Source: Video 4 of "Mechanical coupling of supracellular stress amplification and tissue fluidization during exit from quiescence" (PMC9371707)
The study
The authors make confluent sheets of HaCaT cells (an immortalized human keratinocyte line) quiescent by removing serum, give serum back, and examine the mechanical forces and cell behaviour that follow.

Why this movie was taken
It is part of a look at actin at the basal cell surface, the side facing the glass, after serum is returned. Cells were kept without serum for 48 h, then restimulated with serum for 15 h before imaging. Red is LifeAct-RFP, which labels actin filaments. Grey is not explained in the legend; the methods describe cells that also carry EGFP-histone H2B, a nuclear marker. Dark areas without red are not explained either. Single panel, one confocal z-plane at the basal surface, 40x oil objective. The legend gives 15 to 16 h after serum and 1 min between frames; the file has 26 frames, so the exact interval is unsure. No clock is printed. Scale bar 50 µm.

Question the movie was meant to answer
How is actin arranged at the basal surface of the cells at this time after serum return, and does it change over the movie?

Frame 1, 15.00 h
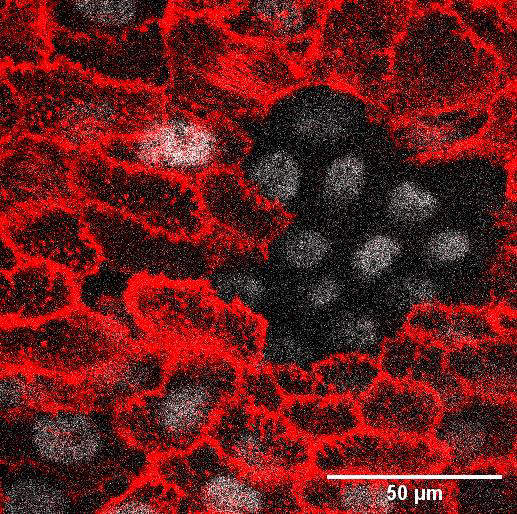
These HaCaT keratinocytes form a confluent sheet, gripping each other through cell-cell junctions and the glass through integrin adhesions. In epithelia generally, actin serves both contacts: cortical bundles brace the borders, while basal stress fibres or protrusions transmit traction to the substrate. Serum withdrawal made the sheet quiescent, and serum return supplies growth factors and lipids that can activate Rho-family GTPases and actomyosin. The movie asks how basal actin is organised 15 h into that response, and whether it is stable or remodelling.

At this point the cells concentrate basal actin at their edges. LifeAct marks thick peripheral bands, many with ragged or spiky inner margins that could be short radial bundles or the edges of ruffles or overlapping protrusions. Beneath the cell bodies actin is sparse, with scattered puncta whose identity LifeAct alone cannot settle; adhesion-associated patches or small protrusions are possible. Long stress fibres are not prominent, although a few cells beside the unlabelled patch show faint parallel streaks.

That patch is probably not a wound: it contains about a dozen nuclei, presumably H2B-labelled, so its cells most likely express little or no LifeAct. Their actin is unreported, not necessarily absent. One frame cannot show movement.

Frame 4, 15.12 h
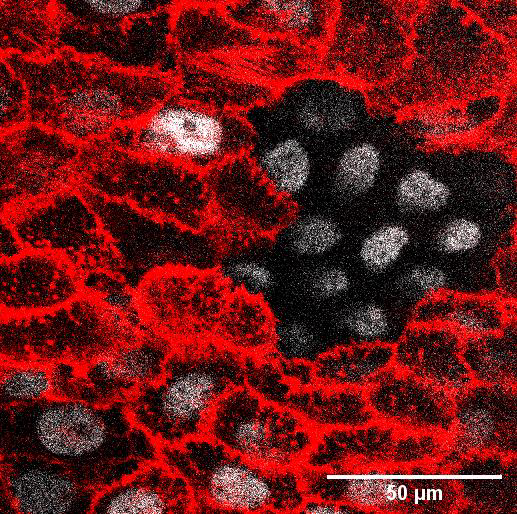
The sheet moves as a unit while the cells rework their basal actin locally. Over about 7 minutes, nuclei of the unlabelled group shift roughly 4 to 5 µm and the labelled borders roughly 3.5 µm the same way, and neighbours keep their places. This pace, around 30 µm/h, is close to the 37 µm/h average peak reported for serum-restimulated HaCaT sheets 8 to 16 h after stimulation (PMC6131553). Collective migration is therefore likely, with junctions and basal traction carrying cells together, although this view alone cannot exclude stage drift. Several nuclei well behind the group move only 2 to 3.5 µm, which hints that part of the motion is real.

Remodelling shows up within cells, where drift cannot explain it. The strongly labelled cell bordering the unlabelled group spreads actin inward from its thick rim, then partly clears it again. Nearby, a cell extends a puncta-rich margin beyond its former edge, and the small dark area beside it narrows. This fits Rac- and Arp2/3-driven protrusion, perhaps beneath a neighbour. Parallel fibres ahead of the unlabelled group look clearer, but nuclei brighten and sharpen too, so a focus change may contribute.

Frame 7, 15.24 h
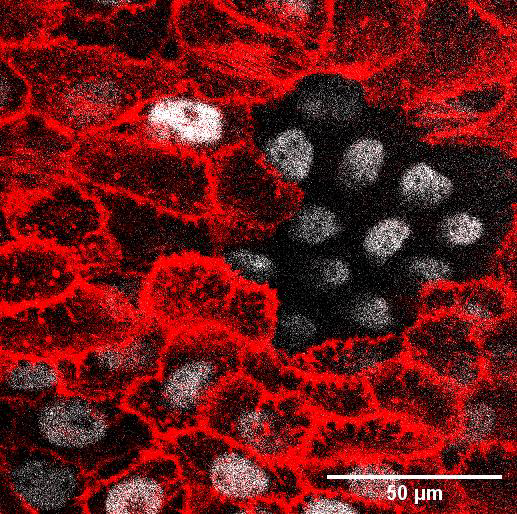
The sheet keeps flowing in the same direction, nearly but not perfectly uniformly. Over about 7 minutes, nuclei on the brightly labelled nucleus's side of the unlabelled group advance roughly 2.5 to 3.5 µm, and those on its far side roughly 2 to 3 µm. Pure stage drift would move all cells equally, but these ranges overlap, so the difference is only a weak sign of collective movement with cells deforming to accommodate it.

Basal actin keeps turning over. The cell behind the strongly labelled cell develops a sharper arc of actin along its front, fading back toward its nucleus and facing the direction of flow. That resembles a lamellipodium, possibly reaching under its neighbour, as cryptic protrusions do in other epithelia (PMC8784505). Farther back, another cell turns a few short teeth inside its leading border into a longer, regular comb, and the flattened cell behind the unlabelled group grows similar inward ribs.

Meanwhile cells beside the bright nucleus lose their ragged margins and puncta, leaving thinner, smoother borders, and parallel fibres show across the group. Local retraction or actin disassembly could explain this, but a slight focus change could too.

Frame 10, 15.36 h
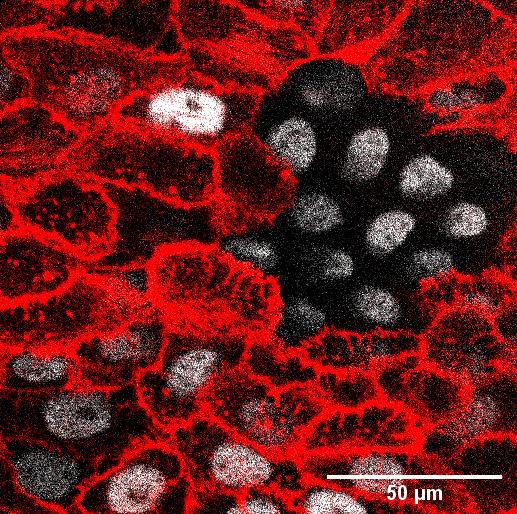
The cells reorganise basal actin fastest where one overlaps another. The sharp arc in the cell behind the strongly labelled cell blurs within 2 to 3 minutes and is gone by about 5. A broad actin mesh then covers the rear third of the strongly labelled cell and persists, while the zone between it and the follower's nucleus clears. The follower's lamellipodium may have pushed under its neighbour, or it may have withdrawn as the neighbour spread backward. With both cells labelled, actin alone cannot tell whose filaments these are.

The strongly labelled cell also builds short, regularly spaced ribs perpendicular to its edge facing the unlabelled group. Bundles embedded in a protrusion, or retraction folds, could look like this. The comb-like cell farther back keeps its projections, so some arrangements outlast others.

The sheet still flows the same way, by roughly 2 to 4 µm. A nucleus emerging beside fading fibres near the unlabelled group could reflect a focus shift.

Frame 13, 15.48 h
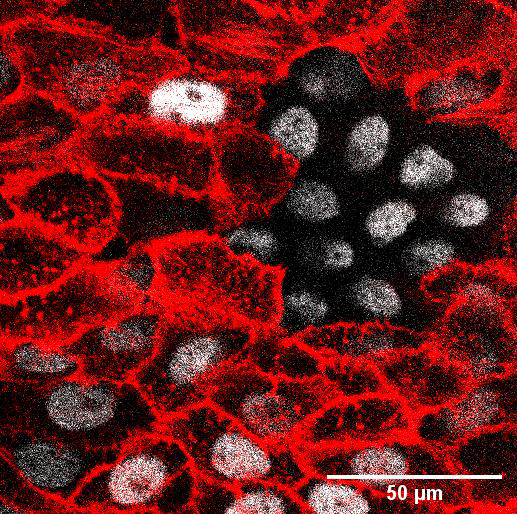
The cells keep their peripheral actin bands but replace the ribs inside them within minutes. The strongly labelled cell loses its regular ribs by the end of the interval, leaving a finer, irregular mesh, while its broad rear mesh persists. The flattened cell behind the unlabelled group sheds most of its long inner ribs in the first 5 minutes and bows its front into an arch, then lines that arch with short teeth again. A comb-bearing cell deeper in the sheet thins its projections to a few strands, then shows shorter stubs and puncta.

Borders thus outlast internal structures, as expected if junctions stabilise the cortical bands while protrusive or adhesive actin turns over quickly. The ribs were probably transient protrusive bundles or folds, not mature stress fibres. A small dark area also opens beside the puncta-rich cell; retraction of basal edges or exposure of an unlabelled neighbour could explain it. Farther back, one cell's actin begins to notch the H2B signal of a neighbour's nucleus.

Nuclei on both sides of the unlabelled group advance by overlapping amounts, about 2 to 3.5 µm, so this interval adds little evidence against stage drift.

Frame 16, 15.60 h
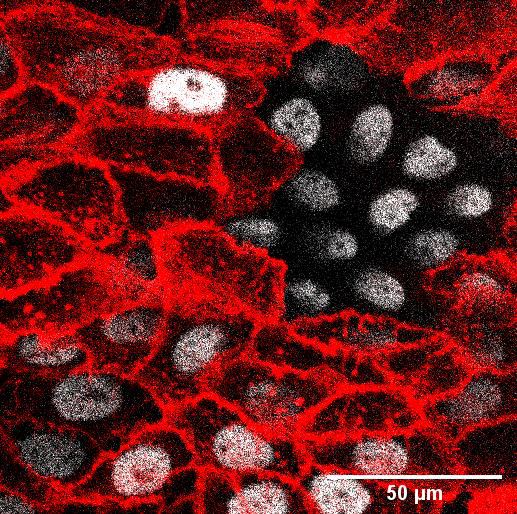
The cells keep remodelling basal actin, and ribs lost earlier now reform. In the flattened cell behind the unlabelled group, the short teeth along the arch lengthen into hooked inward spikes that reach over its nucleus. This points to repeated assembly and disassembly rather than steady progress toward stress fibres. The strongly labelled cell gains an inner actin line parallel to its edge facing the group; a folded margin or a new arc behind a protrusion could produce it.

Cells also trade basal territory. The puncta-rich cell's rounded rim frays and spreads, refilling the dark area that had opened beside it. Farther back, actin from one cell advances deeper across part of its neighbour's nucleus, whose H2B signal fades there until the nucleus looks notched. A cryptic protrusion under that neighbour, lifting its nucleus out of the plane, would explain both; a dent in the nucleus is the alternative.

The sheet advances another 2.5 to 3.5 µm almost uniformly, so this interval does not separate local migration from drift.

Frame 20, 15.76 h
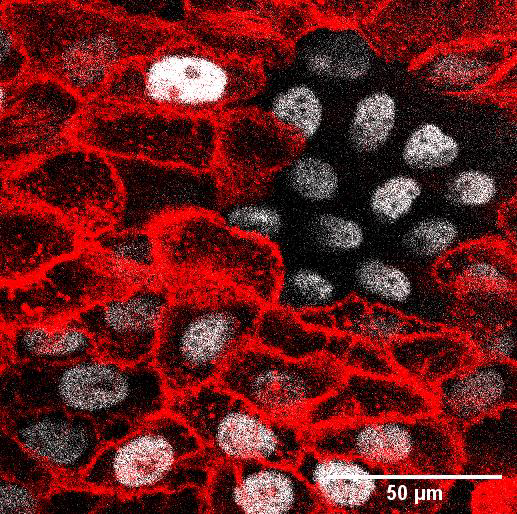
The cells bordering the unlabelled group draw in ragged protrusive margins and round off their basal edges. The strongly labelled cell loses its inner actin line early and stays angular and frayed for several minutes. In the second half it forms a smooth, curved rim, with its corner lagging slightly behind the adjacent nuclei. Across the group, another cell's toothed front also becomes a rounded arc. Cortical actomyosin tension after local protrusions withdraw would produce this shape, though LifeAct does not report tension.

The flattened cell behind the group loses its toothed arch again, leaving a peaked margin and scattered puncta, while the comb-bearing cell deeper in the sheet loses most of its inward spikes. Peripheral bands and the strongly labelled cell's rear mesh persist, so turnover remains mostly inside a durable border network.

Nuclei advance about 3 to 4 µm, but several rear nuclei also slide sideways by about 2 µm while the bright nucleus does not. Uniform drift cannot explain that, so the sheet is probably deforming.

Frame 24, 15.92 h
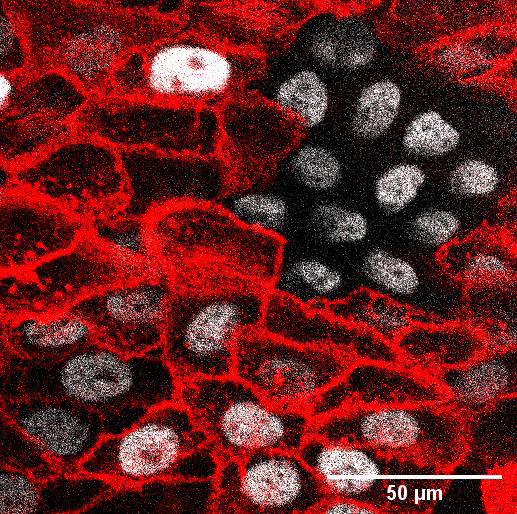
The cells behind the unlabelled group straighten their borders and clear actin between them. A cross-band spanning a narrow basal strip thins steadily and is almost gone by the end, leaving one elongated compartment. It was probably a neighbour's protrusion withdrawing or an internal bundle disassembling, rather than a lost junction. Just behind, a cell's bulging edge flattens by mid-interval into a straight border, making its neighbour's basal outline triangular. Cortical tension or retraction of overlapping protrusions could cause this.

Elsewhere rounding reverses. The strongly labelled cell's curved rim sharpens back into a corner, and the rounded arc across the group frays into spikes. Smoothing at 15.76 h was thus one phase of a protrusion-retraction cycle, not a lasting state. Inside the cell behind the bright nucleus, a short stub already hanging from the border lengthens into a strand about 5 µm long, without any wider stress-fibre assembly.

Most nuclei advance a similar 3 µm or so, which does little to separate migration from drift.

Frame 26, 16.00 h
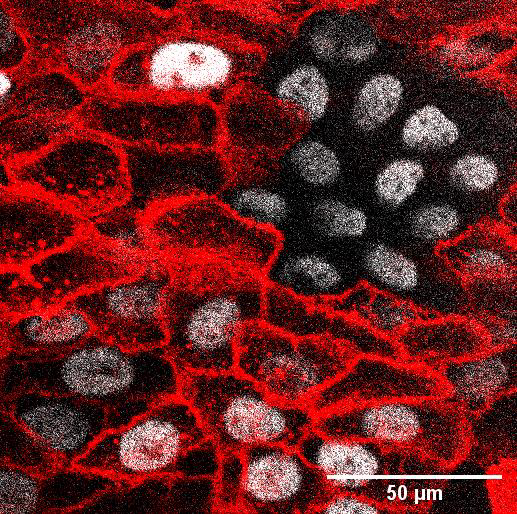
The cells end the hour still reshaping basal actin inside a persistent border network. The puncta-rich cell condenses its frayed, meshy margin into a smoother, more compact rim, leaving distinct puncta inside: a probable retraction after the spreading seen earlier. The flattened cell behind the unlabelled group also smooths part of its spiky front. Just behind the elongated compartment, a neighbour does the reverse: late in the interval its straight front becomes scalloped around a small inward spike, with patchy actin beside it, while the actin spot over its nucleus breaks into scattered puncta. Local protrusion or membrane folding could explain this.

The strand behind the bright nucleus fades to a trace, so it was not an early stable stress fibre. The strongly labelled cell's rear mesh now shows a clearer line separating it from a band ahead of the follower's nucleus, probably a border over overlapping lamellae.

Nuclei advance another 1 to 2 µm. Basal actin thus stays mainly peripheral but turns over within minutes; the driving signals remain untested here.

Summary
Keratinocytes in a confluent sheet use actin both to brace their junctions and to grip the glass. Throughout 15.00-16.00 h, these cells kept strong peripheral LifeAct bands while reworking the basal actin inside them. Ragged rims and comb-like ribs were common at 15.00-15.24 h. Individual structures then came and went within minutes: the strongly labelled cell beside the unlabelled group replaced its ribs with a mesh by 15.48 h, rounded its rim by 15.76 h and became angular again by 15.92 h. Many borders ended smoother. Parallel fibres stayed confined to a few cells.

Meanwhile the nuclei travelled together, about 19-26 µm, mostly keeping their neighbours and differing by a few micrometres, so the sheet deformed. Most of the shared motion is probably migration: the study's own low-magnification nuclear movie moves about 40-45 µm/h at this stage, earlier HaCaT work reports a 37 µm/h average peak at 8-16 h (PMC6131553), and the study's actin movie of the first 2 h hardly shifts. Drift in this field was still not measured. Rac-driven protrusion, actomyosin retraction and persistent junctional actin would probably explain the behaviour, but none was tested. If frames were truly 1 min apart, the movie lasted only 25 min and rates are higher, near 55 µm/h; reported speeds do not settle which is right.

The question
The movie answers mostly. Basal actin is organised mainly as peripheral bands with ragged, spiky or ribbed inner margins, plus puncta and meshes beneath some cells; stress fibres are uncommon (15.00, 15.24 h). It does change: ribs and toothed margins dissolve, and some reform, while borders persist (15.24-15.76 h). Early smoothing is uncertain, because nuclei brighten and sharpen mostly before about 15.5 h, so the plane may have risen or the cells flattened. Later changes come after that sharpening has largely levelled off, and local reversals make real turnover convincing. In the study's movie of the first 2 h, a different field, cells have smoother borders and more parallel fibres and barely move, so ragged margins and migration may go together. Without matched fields or adhesion and Arp2/3 markers, this movie cannot show that serum caused these structures or prove that they are lamellipodia.

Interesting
1. A labelled cell's pointed front gradually covers more of the nucleus of an unlabelled neighbour, from about 5% of the nuclear area early on to about 16% at 16.00 h, mostly after 15.56 h. Farther back, another cell's actin spreads over a neighbour's nucleus from 15.44 h and leaves it notched. Both could be cryptic protrusions crawling beneath neighbours. Moderate confidence: in the first case the label identifies the actin's owner, but one plane cannot show which cell lies underneath. Two-colour mosaic cells with z-stacks or TIRF would test this.

2. The nuclei move coherently but unequally. This could mean collective migration, with cells deforming as they go. Confidence is high for relative movement and fairly high for migration as the main cause of the shared displacement, given the near-static early movie. Tracking nuclei against beads fixed to the glass would separate migration from drift, and Rac or myosin inhibition would test the driver.

3. Ragged basal margins become scarcer, and nuclei sharpen, but not in step: most sharpening is over by about 15.5 h, whereas the deep comb loses its teeth at about 15.6-15.7 h. Focus or cell thinning may explain the early smoothing but less easily the later loss. Low confidence. Repeated z-stacks with focus lock, a membrane marker and a paxillin marker would distinguish these.

